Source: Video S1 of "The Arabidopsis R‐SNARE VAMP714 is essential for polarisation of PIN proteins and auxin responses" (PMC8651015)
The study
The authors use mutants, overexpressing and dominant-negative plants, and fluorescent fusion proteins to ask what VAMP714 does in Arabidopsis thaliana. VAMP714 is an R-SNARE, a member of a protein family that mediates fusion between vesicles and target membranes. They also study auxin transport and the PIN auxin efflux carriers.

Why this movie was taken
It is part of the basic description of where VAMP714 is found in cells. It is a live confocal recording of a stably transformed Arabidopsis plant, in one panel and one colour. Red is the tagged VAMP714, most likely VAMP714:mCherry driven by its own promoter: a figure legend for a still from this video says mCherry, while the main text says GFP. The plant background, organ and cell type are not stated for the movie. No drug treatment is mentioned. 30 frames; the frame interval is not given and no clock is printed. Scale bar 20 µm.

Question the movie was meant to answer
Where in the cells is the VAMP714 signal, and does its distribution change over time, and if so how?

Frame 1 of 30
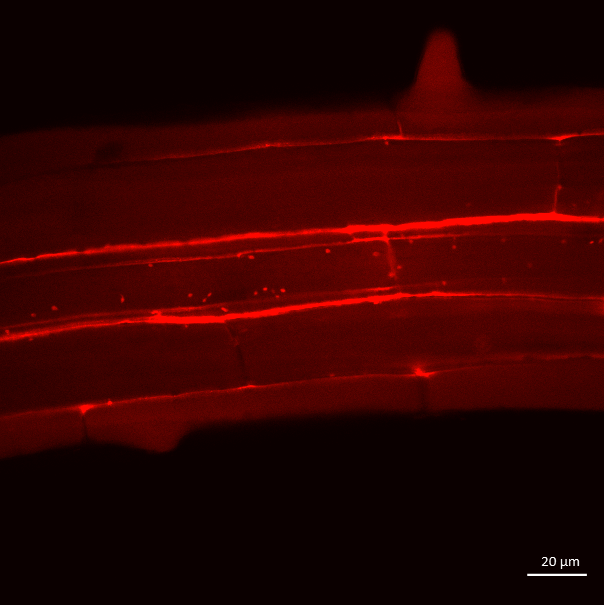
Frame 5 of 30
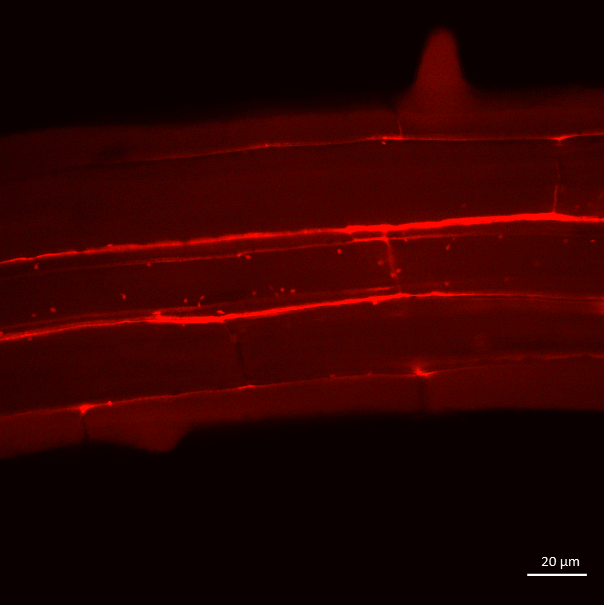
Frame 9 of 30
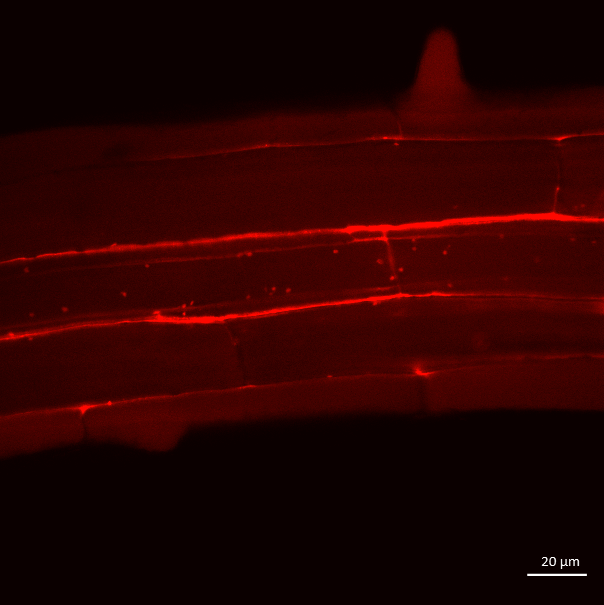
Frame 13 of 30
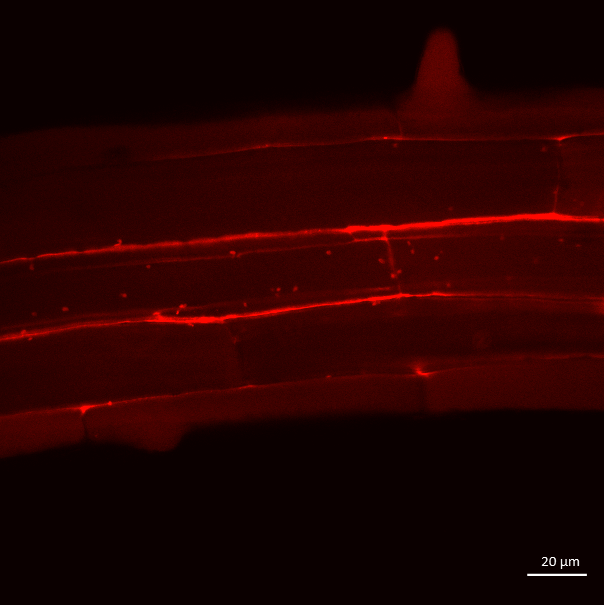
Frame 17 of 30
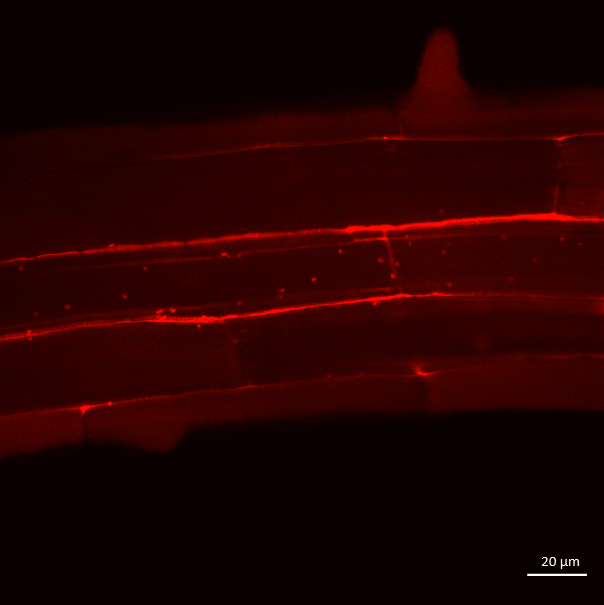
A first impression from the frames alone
VAMP714 edge signal is missing from the outward cell surface while inner long edges are strongly marked. Seen: the inner edges between files carry thin to very thick VAMP714 lines, strongest around the middle file. The outer boundary of the outermost cells, and the outline of the hair projection, show only diffuse fill fading into the background, with no bright rim. A protein spread evenly over plasma membrane or cortical cytoplasm would be expected to line this face too. Inference: the edge pool could be polarised away from the outer face, or enriched in inner tissues, which matters in a study of PIN carriers because these are themselves polar. Caution: the outer surface is curved and looks blurred, inner edges carry two adjacent membranes, and promoter activity may differ between cell layers.

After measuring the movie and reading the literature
Missing outer root-cell rim may just be undetectable
The tagged protein VAMP714 outlines the inner edges of root cells but not the surface facing outside; in this one movie a faint outer outline would be lost in blur, and the outer cells also lack an outline on much of the walls they share, so avoidance of the outside face is neither shown nor ruled out.

The movie shows one root-hair-bearing organ, almost certainly a root, with tagged VAMP714. The test that would settle the first reader's idea, a ratio to a non-polar membrane marker in a z-stack, cannot be run: there is one colour, one plane and no second movie.

What is seen: the outer surface has no clear rim in 5 of 5 measured stretches, nor along the hair. This is not bleaching or drift.

What it means is limited. The outer surface is curved and carries one membrane; inner edges carry two. When I added artificial one-membrane rims, one of half the local epidermal line was invisible almost everywhere, including on the hair. Only a much stronger rim would have been seen, and only on the sharpest stretch. A uniform but faint epidermal membrane signal is therefore not excluded.

Cross-walls between epidermal cells offer a better but imperfect control. The outermost third is unlabelled in 3 of 3, although it lies near the blurred root edge. The middle third is unlabelled in 2 of 3 and faint in one. Injection shows this excludes a line as strong as the lower epidermis/cortex line (29) in the two dark walls, not one of 13. So poor edge signal is not confined to the outward face. Line strength also rises inward, from 13-37 to about 135 beside the middle file.

The source paper gives an ordinary reason: promoter activity is strongest in the stele, and the authors call epidermal and cortical expression weaker. Fig. 4h shows the bare outer face of this same recording without comment.

Two results go against that reading. The diffuse fill is as bright in the epidermis as inside, and brighter in the hair, so the red signal itself is not low there. And 4 of 5 cross-walls fade from inner to outer, beyond every shifted control line; one does not. BOR1, a stele-facing transporter, fades this way, and non-polar markers do the opposite (PMC4950145). But moving puncta lie on wall D and some on E, wall A is lit only beside a filled corner, and an edge cannot be assigned to one of two cells. Cytoplasm, or freed mCherry in wall space, would look similar; mCherry can glow there (PMC6508812).

Seen: no visible outer rim, an inward rise, and an outward fade in 4 of 5 walls of one root. Untested: whether lines are plasma membrane, lower epidermal delivery, and polarity. What remains new is a possible inner bias of an R-SNARE, at low probability.

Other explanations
1. Inner-lateral polarity, BOR1-like, about 15%. Needs a non-polar marker and assignment of lines to one cell; neither possible. FOR: 4 of 5 cross-walls fade outward beyond all nulls; BOR1-GFP drops from inner to outer domain, whereas non-polar markers decrease from exterior to interior (PMC4950145). AGAINST: wall B shows none; in A the line is in the inner third only, next to a filled corner; moving puncta lie along D and some on E in Fig. 4h, so their fade may be cytoplasm; each edge mixes two cells.
2. Luminal/apoplastic mCherry, about 15%. Needs plasmolysis or a free secreted mCherry control; not available. FOR: C-terminal tag faces lumen or wall (established topology); filled corners and thick lines; mCherry suits the apoplast (PMC6508812); could wash off the outer face. AGAINST: middle third of 2 of 3 epidermal walls has no line; BFA bodies form in the paper.
3. Parietal cytoplasm/ER thicker at inner edges and corners, about 15%. Needs a cytosol or ER marker; not available. FOR: puncta run beside the lines and along wall D. AGAINST: no direct test.
4. Bleaching, drift or repeated frames: rejected as the cause; outer-half cross-wall values in A, B and C stay negative in all 6 time blocks although fill falls to 31-91%.

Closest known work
PMC8651015 (source, opened): same fusion; reports the inward-high expression; does not analyse the outer face or cross-wall fade.
PMC4950145 (opened by keyword), nearest for polarity: BOR1-GFP sits on the inner domain of root epidermis and drops outward along the cross-wall; non-polar markers are weakest on the inner side. Same: direction of fade. Differs: a transporter, quantified with controls; it halves two-cell edges and warns of geometry. Left as new: only a possible similar fade for an R-SNARE, in 4 of 5 walls of one root.
PMC6508812 (opened by keyword): mCherry suited to the apoplast; supports the tag rival's feasibility.
PMC3931630 (abstract only): mCherry released from a lysosomal fusion; other organism.
PMC4737877 (abstract only): BOR1 stele-side polarity.

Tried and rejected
First outer-edge measure misplaced the edge at several positions; replaced by a check. The hair outline as proof of a missing rim failed: even a rim of 30 reads only 1.02-1.06. My earlier claim that epidermal cross-walls are dark over their outer halves was narrowed by thirds: the middle third of C is faintly positive, and a line of 13 would be missed. My earlier count of 3 fading walls became 4 of 5 against shifted nulls. Line bleaching was not used, since thick lines start saturated. Searches for a face-specific VAMP714 study found none beyond the source, open-access abstracts only.

